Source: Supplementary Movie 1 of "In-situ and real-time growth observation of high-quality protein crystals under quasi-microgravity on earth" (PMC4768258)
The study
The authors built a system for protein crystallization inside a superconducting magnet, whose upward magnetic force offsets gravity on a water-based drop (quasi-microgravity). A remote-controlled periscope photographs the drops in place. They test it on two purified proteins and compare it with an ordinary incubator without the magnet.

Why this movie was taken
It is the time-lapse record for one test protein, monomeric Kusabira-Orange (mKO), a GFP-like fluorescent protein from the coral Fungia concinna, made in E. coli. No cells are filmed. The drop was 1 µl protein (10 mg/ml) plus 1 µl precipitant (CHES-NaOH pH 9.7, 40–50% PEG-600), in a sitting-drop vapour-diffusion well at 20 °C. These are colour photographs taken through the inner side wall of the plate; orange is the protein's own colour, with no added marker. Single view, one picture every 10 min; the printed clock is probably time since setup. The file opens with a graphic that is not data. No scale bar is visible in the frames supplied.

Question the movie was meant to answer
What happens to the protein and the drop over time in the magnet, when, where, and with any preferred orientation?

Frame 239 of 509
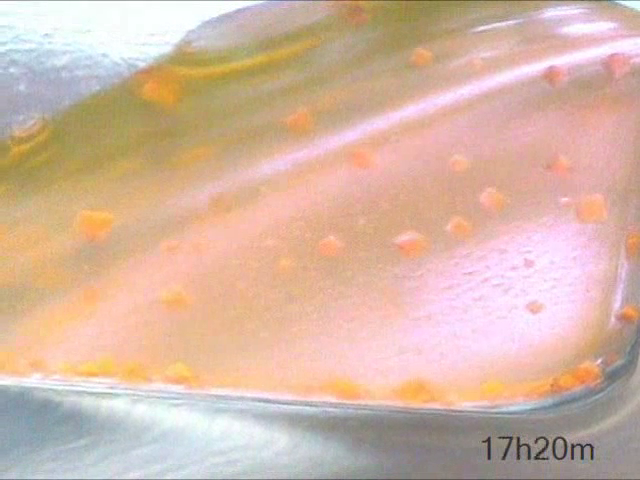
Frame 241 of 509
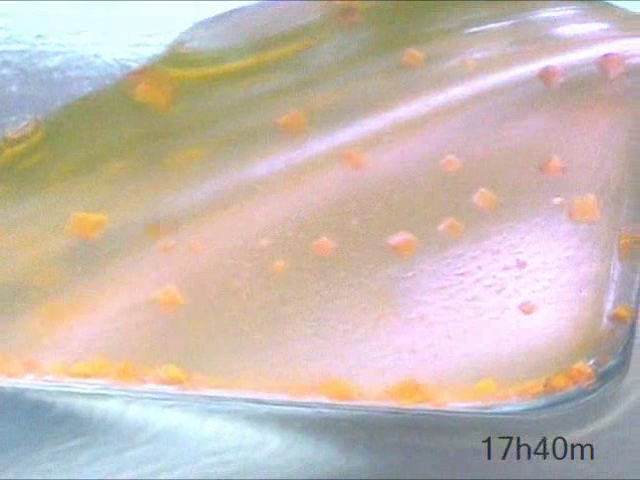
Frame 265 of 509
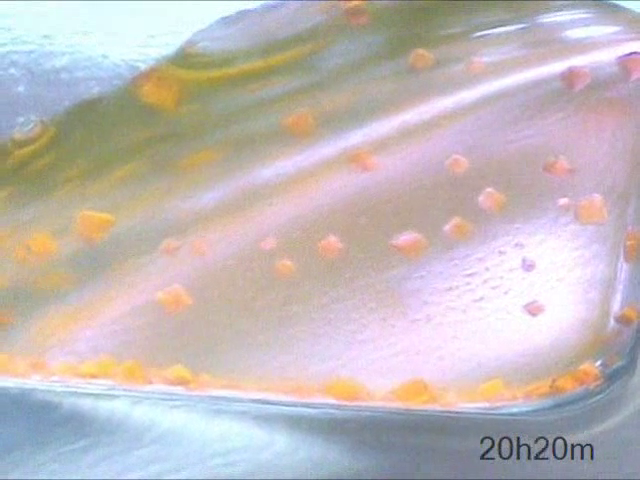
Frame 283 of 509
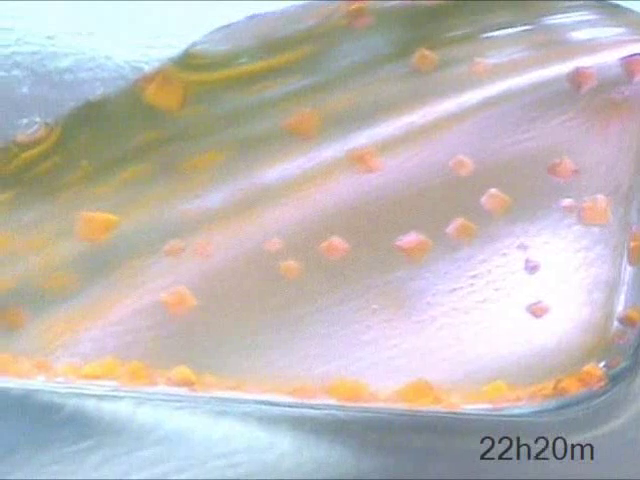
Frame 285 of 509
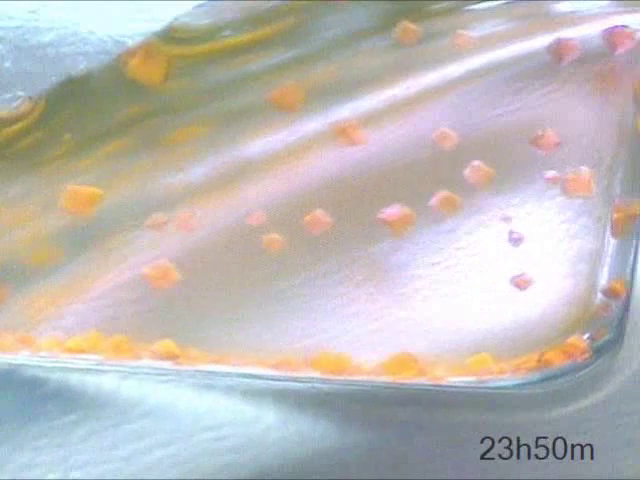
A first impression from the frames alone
Two loose mKO grains cross the drop in succession on a similar path, then brake, while their neighbours stay still. Frames and notes: from about 16 h 20 min and again from about 16 h 50 min, a blurred grain moves obliquely rimward and down the slope of the drop surface, then slows sharply. The second is seen beside the light band at 17 h 20 min and further rimward at 17 h 40 min, and creeps on for hours. Fixed crystals do not move. Inference: a shared path and braking suggest one field of force or flow, such as residual weight along the air surface, a sideways magnetic component, or surface-tension flow that fades as the drop thins. This is the most direct evidence that solid can be mobile here, so it probes how well weight is cancelled.

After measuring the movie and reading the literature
Loose protein crystals glide apart in the drop
In one drying drop inside the magnet, four small protein crystals could be followed gliding slowly and then braking, two to the left and down and two earlier ones to the right and slightly up, while clearly visible neighbours stayed put; what pushed them is untested.

What pushed these crystals could not be tested: there is no second view, tracer or no-magnet movie. What can be shown is that they moved.

After aligning the pictures and removing the static scene, two small dark grains stand out. The first runs left and downward from about 16h20 at up to 0.47 um/s, brakes within two pictures, rests about 20 minutes and then creeps out of view. The second follows at up to 0.26 um/s and brakes to a creep lasting hours. Obvious neighbouring crystals stay put by eye, and tracked fixed features shift by only a few pixels (not all are verified crystals). The light band sinks only 4-5 px, so a moving refraction image is not the explanation. The shared path is partial: the grains are 10 px apart upstream but 54 px apart downstream, and brake at different places.

Two earlier crystals do the opposite. Between about 12h and 15h30 they move 84 and 99 px to the right and slightly up, braking in the same way. Both end flat on top and pointing down beneath the light band, as crystals hanging from the air surface would. So of four linked grains, two go each way. A constant uniform sideways or downward pull does not fit this simply. Three things limit that argument: the two directions are seen at different times, the upward part is small compared with registration error, and depth could disguise a slope.

The best reading, at about even odds, is transport along the air surface of the shrinking drop by surface-tension flow or surface shape, perhaps with some residual weight. Residual weight alone is large enough in size (the paper gives -0.11 to 0.15 G) and stays the main rival. Evaporation flow alone looks too slow for the fast phase by a rough estimate. A sideways magnetic force is unlikely because the camera looks outward from the centre of a ring-shaped plate (inference). PEG drops elsewhere show inward surface flow, which counts against a simple match.

The only other movie shows no glide, but uses a different protein in the same magnet and is not a control. The paper reports shrinking drops and falling menisci, not moving crystals, and its stills do not show them. Surface transport of particles in drying drops and crystals hanging at the air surface are known. This is a modest new case: a caution, from one drop, that offsetting weight need not make a drop motionless.

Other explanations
(1) Residual weight or buoyancy along a sloping surface, alone, about 0.25. For: A and B move down; the paper gives -0.11 to 0.15 G for water; a rough Stokes estimate with assumed values (20 um radius, 10 mPa s, density excess 150 kg/m3) gives about 13 um/s at 1 G, so a few per cent of G suffices. Against: R1/R2 go right and slightly up. Perspective or a slope in depth could hide this, and their rise is small, so it is weakened, not excluded.
(2) Bulk thermal or solutal convection, about 0.13. No test possible here.
(3) Sideways magnetic force, about 0.05. Against: ring-shaped plate viewed from the centre, so image horizontal is close to tangential (inference); two directions seen.
(4) Evaporative coffee-ring flow alone, about 0.05. A rough estimate (assumed half of 2 ul lost in 20 h through 2 mm2) gives about 0.01 um/s, far below the fast phase, nearer the slow creep.
(5) Moving refraction image or registration error, about 0.02. Band moves 4-5 px while A and B move hundreds, by different amounts in the same pictures, and R2 is nearly still.
(6) Codec artefact: blocks and trails occur near grains, but grains persist through many independent pictures.

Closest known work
Nearest opened: PMC9536018 (abstract and introduction passages): particles in an evaporating water-glycerol drop accumulate near the air surface, attributed mainly to solutal Marangoni flow. Same: transport in a drying mixed drop ending at a place short of the contact line. Differs: microparticles, no magnet, no growing protein crystals.
PMC5428518 (opened, passages): PEG in drying drops gives inward surface flow and a Marangoni vortex; same solute family, no magnet, direction counts against a simple match.
PMC10734214 (opened, passages): salt crystals nucleate at and hang from the air surface; same pendant form as R1/R2, no glide in passages read.
PMC11825019 (opened, passages) and PMC9568516 (abstract; keyword read without match): levitated protein crystals in a magnet; no sideways glide in what was read.
PMC8854672 (opened, passages): microgravity transport; cites Molenkamp, Janssen and Drenth 1994, 'Protein Crystallization and Marangoni Convection', which I could not open and which is a likely precedent.
Left as new: only the record of four crystals gliding and braking in a magnetic quasi-microgravity drop.

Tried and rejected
A check (band and S2 in one script) gave no output and was split into checks. Automatic detections at f286-509 were mostly band and registration residue and were not used. S2 detections traced edges, glare and growing needles, not gliding objects. Specks over the lower-right glare at f181-226 appear in single pictures and cannot be linked. The refraction-image reading was tested and rejected. I withdrew two of my own claims: that A starts from rest like a grain leaving a crest (its origin is a diffuse persistent patch), and that the flow diverges at one time (the two directions are not simultaneous).

